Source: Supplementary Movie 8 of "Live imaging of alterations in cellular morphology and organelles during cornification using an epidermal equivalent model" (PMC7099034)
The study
The authues grow a living, multilayered epidermis from normal human keratinocytes and use two-photon time-lapse imaging to follow cell shape and organelles as granular cells, just under the stratum corneum, turn into corneocytes (cornification).

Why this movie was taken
It follows two kinds of organelle together in granular cells of the untreated model. Blue is CellTracker Blue (cell shape); green is MitoBright Green (mitochondria; it accumulates in polarized mitochondria and tends to be retained after the membrane potential falls); red is LysoTracker Red (acidic vesicles, including lysosomes). The left panel appears to be an enlargement of the white box in the right panel. One frame every 1.5 min; the printed clock runs from 0.0 to 118.5 min. The length of the scale bar is not stated for the movie.

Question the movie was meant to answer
How do the mitochondrial signal and the position and movement of acidic vesicles behave over time in a granular cell, and how are they related in time?

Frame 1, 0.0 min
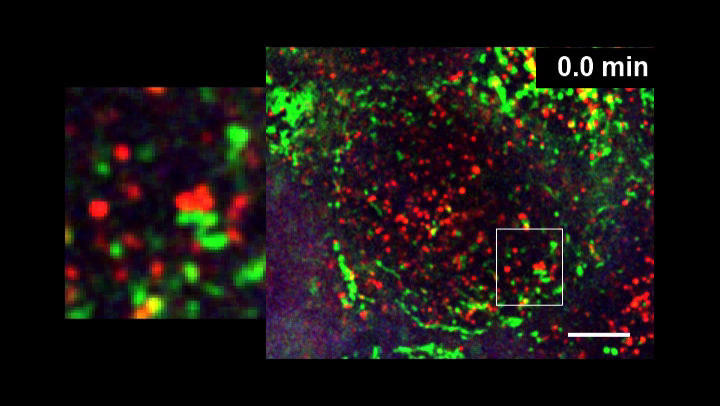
A granular keratinocyte, one of the last living cells beneath the stratum corneum, is being followed as a candidate for cornification, the terminal program in which a cell dismantles its nucleus and organelles and becomes a flat, keratin-filled corneocyte. Its mitochondria supply ATP and can trigger death signalling; its acidic compartment includes lysosomes and autolysosomes, and LysoTracker may also report acidic lamellar granules. In other keratinocyte studies, autophagy and mitophagy contribute to organelle clearance, so the movie asks whether acidic vesicles move to mitochondria, and whether the mitochondrial signal changes before, during or after that. Because MitoBright tends to be retained after depolarization, its presence alone does not prove the mitochondria are still energized.

At the start, the cell still holds both organelle populations. Acidic vesicles are scattered as separate puncta through its interior, while mitochondria form threads along its lower margin and short fragments elsewhere; neighbouring cells contain denser mitochondrial clumps, so the cells may differ in stage or in depth at this focal plane. In the enlarged region, several acidic vesicles cluster against a bent mitochondrion, with little overlap, and a smaller spot nearby carries both labels. This could be docking, early engulfment or chance proximity; only persistence or joint movement can separate these.

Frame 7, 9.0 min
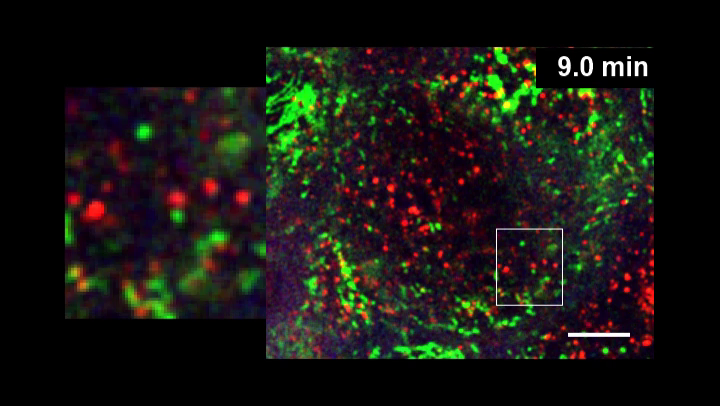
The acidic vesicles and mitochondria in this cell are touching and parting within minutes, with no sign yet of engulfment. The cluster of vesicles stayed against the bent mitochondrion for about 4.5 min, with brief overlap of the labels at the contact at 3.0 and 4.5 min. One vesicle had left by 4.5 min and the rest had separated by 6.0 min, while the mitochondrial signal resolved into a small round piece beside one vesicle and a larger, reshaping body that lay farther away. That vesicle and the small piece remained neighbours to 9 min without merging, which fits tethering better than uptake.

In other cells, lysosome contacts can mark sites of mitochondrial fission; that may have happened here, but a mitochondrion tilting through the focal plane could look the same. The earlier double-labelled spot soon looked more like two adjacent organelles, weakening engulfment there. The long threads at the cell's lower margin now appear as shorter segments, although a slight focus change could contribute. Both populations persist, so clearance is not evident.

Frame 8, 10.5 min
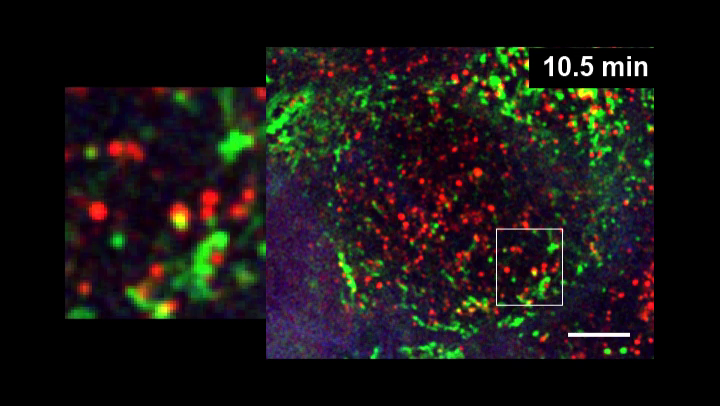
The small mitochondrial piece and its neighbouring acidic vesicle have gone from lying side by side to overlapping, making this pair the best candidate so far for mitophagy. At 9.0 min they were distinct; by 10.5 min both labels share one compact body, with the mitochondrial signal at one end of the vesicle. My earlier preference for tethering over uptake is now less secure. Because the change took no more than 1.5 min, a lysosome could be fusing with an autophagosome that had already enclosed the fragment, but that is a guess: the two organelles may simply be stacked in depth. The focal plane probably shifted, since neighbouring cells' mitochondrial clumps also changed form.

Nearby, another acidic vesicle sits in a notch of a larger, elongated mitochondrion, still a separate spot and therefore more like contact than engulfment. Bright mitochondria persist, so no general clearance is evident. If uptake has occurred, the double-labelled body should stay together as it moves.

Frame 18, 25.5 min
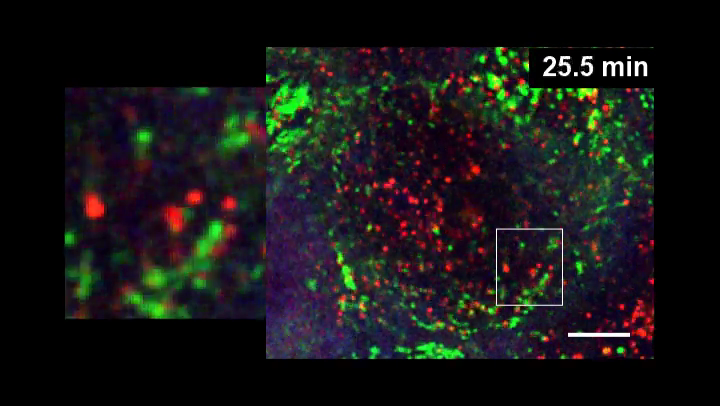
The acidic vesicle and mitochondrial fragment behave as a physically linked pair for about 12 min, then the fragment's signal is lost while the vesicle remains. From 10.5 to 22.5 min the fragment stays on the vesicle's lower or right side, shifting around it as nearby organelles rearrange, which makes my chance-stacking explanation less likely. The pair hardly travels, though, and its two labels stay offset for most of that time, fitting prolonged docking or partial enclosure better than a fragment mixed through an acidic lumen.

Between 22.5 and 25.5 min the MitoBright signal almost disappears, leaving only a faint trace beside the vesicle. Because this dye tends to survive depolarization, lysosomal breakdown is a plausible cause, but detachment or a slight focus change could also explain it: other mitochondria look dimmer here too. The neighbouring larger mitochondrion persists as a thread despite repeated vesicle contacts, so any clearance is local, not yet cell-wide.

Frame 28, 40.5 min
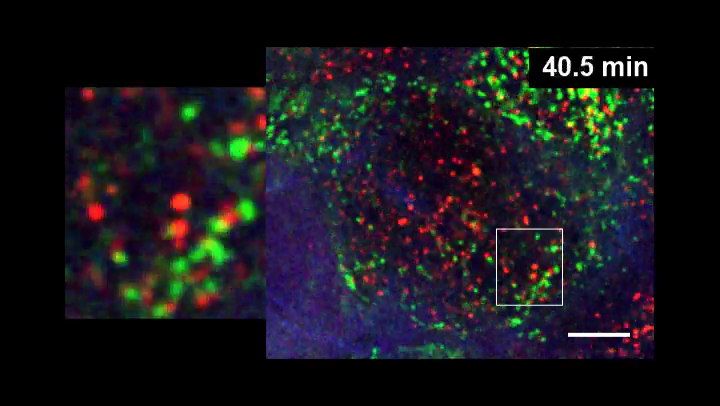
The larger mitochondrion reshapes beside the acidic vesicles and probably breaks up, without being visibly cleared. It shortens from a thread into a thick, rounded body by 30 min, lengthens again by 36 min, then bends and resolves into several pieces by 40.5 min. One piece overlaps an adjacent vesicle, which could mark contact-associated fission or early uptake. Mitochondria in the cells above also turn from clumps into rounder, separate spots late in this interval, so either fragmentation is widespread or the focal plane shifted; the altered CellTracker signal makes a focus contribution likely.

The two vesicles near the earlier fragment repeatedly meet and separate, fitting transient contact better than lasting fusion. Weak MitoBright traces reappear beside them, so the earlier signal loss is weaker evidence for degradation than I suggested. A small mitochondrion that had stayed nearly still gains overlapping LysoTracker signal by 40.5 min, making it a new mitophagy candidate. Both organelle populations persist.

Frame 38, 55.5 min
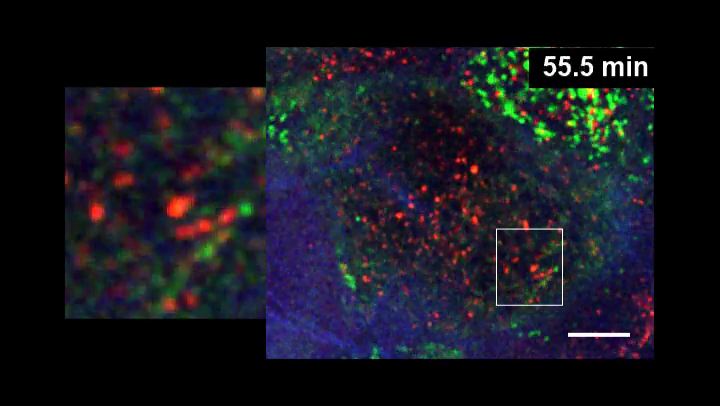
The cell's mitochondria lose most of their discrete MitoBright signal at once, between 54.0 and 55.5 min, while its acidic vesicles persist. Up to 54.0 min mitochondria in and around the enlarged region rearrange at undiminished brightness; one frame later the cell's interior and its upper-left periphery hold mostly diffuse haze. The neighbour at upper right and the mitochondria along the lower-left margin do not dim at this step, so bleaching or defocus is unlikely. A focal shift probably came earlier, at 49.5 min, when those marginal mitochondria and the clumps beyond the upper-left border dimmed.

Losing signal across the cell within 1.5 min is too abrupt for piecemeal mitophagy. Collapse of membrane potential, probably with membrane permeabilization because this dye tends to survive depolarization, would release it into the cytosol and fit the haze. The surviving marginal mitochondria may belong to an adjoining cell.

By 51 min, several vesicles had lined up beside the larger mitochondrion, perhaps along a microtubule, but this local contact cannot explain the cell-wide loss. Vesicles across the cell also shift much less between 54.0 and 55.5 min than before, so traffic appears to stall in the same interval. The double-labelled candidate at 40.5 min did not persist, weakening its mitophagy reading.

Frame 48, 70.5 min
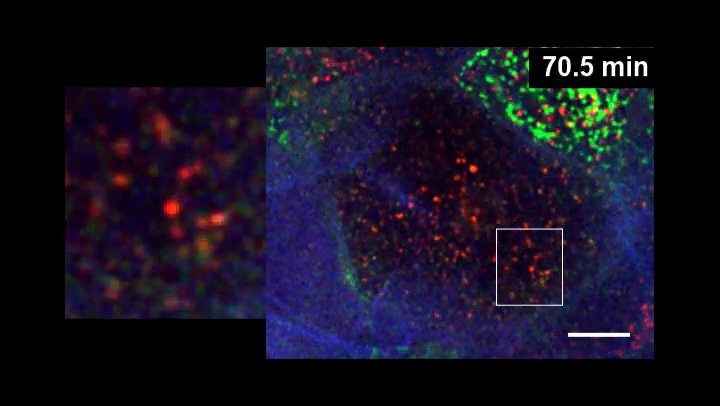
The acidic vesicles have stopped moving, and the cell then probably swells. Before the mitochondrial loss only about 40% of bright vesicles kept their place from one frame to the next; from 55.5 to 66 min about 85% do, while the upper-right neighbour stays near 60%. The stop falls in the same 1.5 min as the MitoBright loss, so the movie does not show which came first. Failing ATP supply to kinesin and dynein is possible, but such a quick stop could also mean one shared trigger: in mouse skin, granular cells show a calcium rise just before cornification [PMC5919969]. Cytoplasm stiffening could also immobilize vesicles.

From about 60 min the cell's interior dims in all three labels and the dark region roughly doubles in area, while the upper-right neighbour does not dim. In another recording of this model, depth sections show the same darkening as the cell thickens before flattening, so swelling is the likeliest reading here. It would thin the remaining MitoBright haze and carry vesicles through the optical section, which may be why the row breaks up and some vesicles dim after 66 min. The vesicles did not gather on mitochondria beforehand, further weakening mitophagy as the main cause. Many still hold LysoTracker, so acidity outlasts motility.

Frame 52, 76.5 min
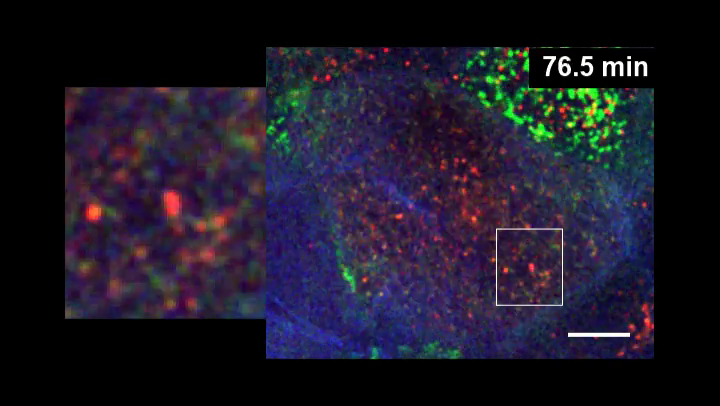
The cell appears to pass from swelling into flattening, the shape change that makes a corneocyte, while its mitochondrial network does not recover. From 72.0 to 76.5 min diffuse signal fills the dark interior: CellTracker roughly doubles, and LysoTracker and MitoBright haze rise with it. The upper-right neighbour and the cell to the lower left hardly change, so this is not a shift of the whole optical section. In another recording of this model, depth sections show the same dark interior filling as the thickened cell collapses and its nucleus flattens. Thinning would concentrate the cell's own dye or bring brighter material above and below into the section; this single plane cannot separate them.

The acidic vesicles stay nearly locked in place. Up to 75.0 min the bright vesicle, the pair beside it and the looser spots above keep almost the same arrangement, and vesicles that had dimmed return at their old positions by 73.5–75.0 min, so the row's apparent break-up after 66 min was not dispersal by transport. This supports lasting arrest and retained acidity in many vesicles about 20 min after the MitoBright loss. At 76.5 min several upper vesicles vanish while one at the left reappears at its old position, as expected if the thinning cell carries them through the section. The lower-left marginal mitochondria brighten again, so they probably belong to an adjoining cell.

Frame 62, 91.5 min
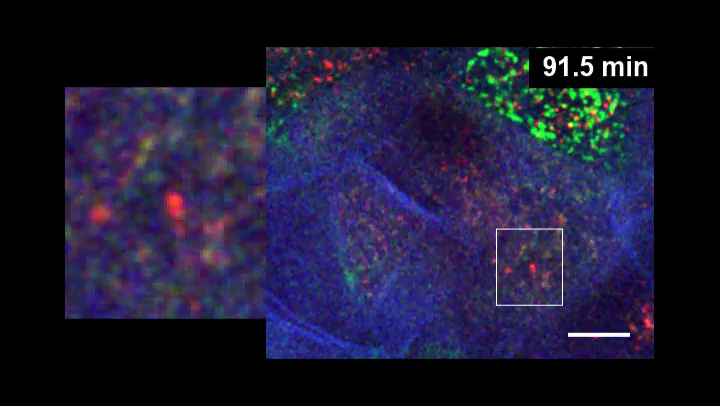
The cell's acidic compartment is failing vesicle by vesicle as the cell takes on its probably flattened form. Diffuse CellTracker climbs until about 79.5 min and then holds, a lasting state rather than a passing focus change. Bright LysoTracker puncta across the cell fall by roughly a third between 76.5 and 91.5 min, and around its centre they give way to a faint LysoTracker haze, while the upper-right neighbour keeps its vesicle number. At 88.5 min the cell borders and marginal mitochondria look much as they did at 76.5 min, yet fewer vesicles stand out, so defocus alone is a poor explanation.

With little ATP, V-ATPase pumps would stop and protons leak out; membrane permeabilization could also release the dye, fitting the haze. A falling cytosolic pH, described after the calcium phase in mouse granular cells [PMC10744242], would also weaken the gradient that holds the dye. None is shown directly.

The loss is uneven: two bright vesicles hold their places, although the left one weakens after 88.5 min, while the curved group beside them fades by 88.5 min and only faintly returns. The sequence is now mitochondrial collapse with vesicle arrest, then swelling and flattening, with progressive LysoTracker loss. The mitochondrial network does not recover.

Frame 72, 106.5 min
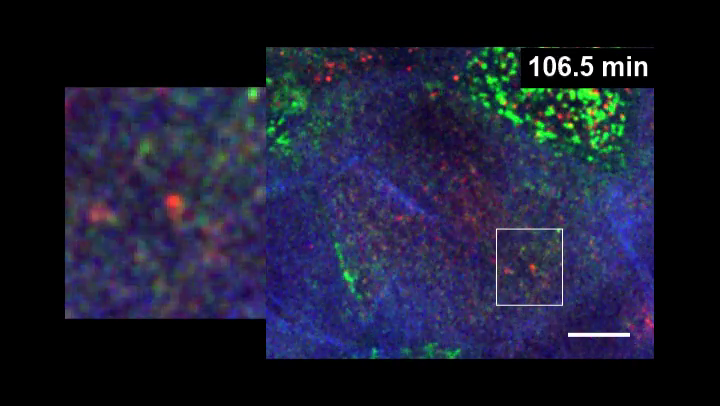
The cell stays in its post-collapse state: its mitochondrial network does not re-form, and its remaining acidic vesicles stay immobile while their number slowly falls. The two surviving vesicles hold the same spacing for the full 15 min, about 50 min after the MitoBright collapse. The left one becomes weaker and more diffuse, while the right one keeps its brightness. Such lasting immobility fits failed transport or a stiffened, keratin-rich cytoplasm, and the retained LysoTracker signal shows that some vesicles can hold acid long after they stop moving.

The lower-right neighbour may be entering the same program. Its vesicles are nearly motionless, its CellTracker signal rises about twofold between 93 and 99 min and stays high, and its vesicles then fade, whereas the upper-right neighbour stays unchanged. Only its edge is in view, so a local change in depth remains possible. Mitochondria brighten along the lower-left margin and in the upper-left neighbour while this cell's interior stays hazy, so the marginal ones probably belong to an adjoining or underlying cell. Faint MitoBright specks near the vesicles come and go without rebuilding threads or being taken up.

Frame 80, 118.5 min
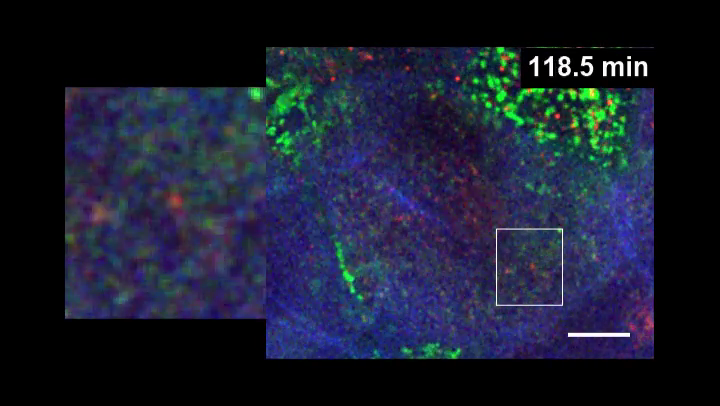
The cell ends the movie still arrested: its mitochondrial network has not returned in the hour since the MitoBright collapse, and its last acidic vesicles in the enlarged region have not moved. The right-hand vesicle holds its place and stays distinct to 117.0 min, so some acidity probably outlasts the loss of transport by at least 60 min; the left one, already diffuse, becomes barely visible. The right vesicle's further dimming at 118.5 min is not good evidence of acid loss, because neighbouring mitochondria change pattern in the same frame, suggesting a focus shift.

A faint MitoBright speck above this vesicle also keeps its position to 117.0 min, so a general stiffening of the cytoplasm remains as plausible as failed motors. Brief MitoBright overlap on the vesicle around 111–112.5 min does not last, so it does not support uptake.

Overall, mitochondrial signal collapse and vesicle arrest came together, within about 1.5 min; apparent swelling and flattening followed, and LysoTracker was lost gradually. Abrupt mitochondrial failure fits this better than vesicle-driven mitophagy, but because the two early events are not separated in time, the movie does not show that one caused the other.

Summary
A granular keratinocyte must clear its organelles to become a corneocyte. From 0 to 54 min this cell held mitochondria and mobile acidic vesicles that met and parted within minutes; its threads became shorter pieces, though focus changes contributed. One vesicle and mitochondrial fragment stayed paired from 10.5 to 22.5 min, without clear engulfment. Between 54.0 and 55.5 min most discrete MitoBright signal inside the cell faded to haze, while the upper-right neighbour and the lower-left marginal mitochondria did not dim, supporting a real, cell-limited loss. Because MitoBright tends to survive depolarization, the loss may reflect membrane permeabilization or dye release rather than lost potential alone. In the same interval the vesicles nearly stopped, and two kept their spacing almost to the end. The interior then darkened from about 60 to 72 min and filled with diffuse signal from 72 to 79.5 min, probably swelling and then flattening. LysoTracker puncta were lost gradually, chiefly after about 60 min. Energy failure halting transport is possible, but so is one trigger for both.

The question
The movie answers it largely at the level of timing. In this cell, mitochondrial signal falls abruptly (54.0–55.5 min), vesicle motility stops within the same 1.5 min, and LysoTracker fades over the following hour. Frames at 0.0 and 25.5 min show both populations, with vesicles regrouping; 54.0 and 55.5 min show mitochondrial loss with vesicles retained in place; 91.5 min shows two vesicles still near their 55.5 min positions; 118.5 min shows no mitochondrial recovery in the interior. Contacts preceded the loss, but vesicles did not gather on mitochondria cell-wide, so vesicle-driven mitophagy is not supported as the main cause. In another recording of this model the mitochondrial signal of a whole cell also drops within one 2-min frame, and its nucleus flattens within the next 20 min. With one optical section and this dye, the movie establishes neither depolarization time nor causality.

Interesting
First, mitochondrial failure and vesicle arrest may be cell-autonomous and share a trigger: the upper-right neighbour keeps both bright mitochondria and moving vesicles. I am moderately confident. A calcium rise precedes cornification in mouse granular cells [PMC5919969]; image a calcium reporter with TMRM and a matrix-targeted fluorescent protein in fast z-stacks, then buffer calcium or block the permeability transition.

Second, a diffuse LysoTracker haze lies near the cell's centre at 91.5 min and faintly at 118.5 min. It could mean vesicle permeabilization, cytosolic acidification as reported in mouse granular cells [PMC10744242], dye binding in the nucleus, or out-of-focus vesicles. My confidence is low. A cytosolic pH sensor, a galectin-3 reporter for damaged lysosomes and a nuclear marker would separate these.

Third, the cell's darkening and refilling match, in another recording with depth sections, transient thickening followed by flattening. I am fairly confident, though this movie has no depth view. The CellTracker lines across the cell, visible by about 49.5 min and so before the collapse, may be borders or folds of overlying cells. The lower-right neighbour may repeat the sequence: its vesicles slow from about 55 to 70 min and its CellTracker rises at 93–99 min. Z-stacks with a membrane marker would test whether each cell swells and flattens on its own schedule.

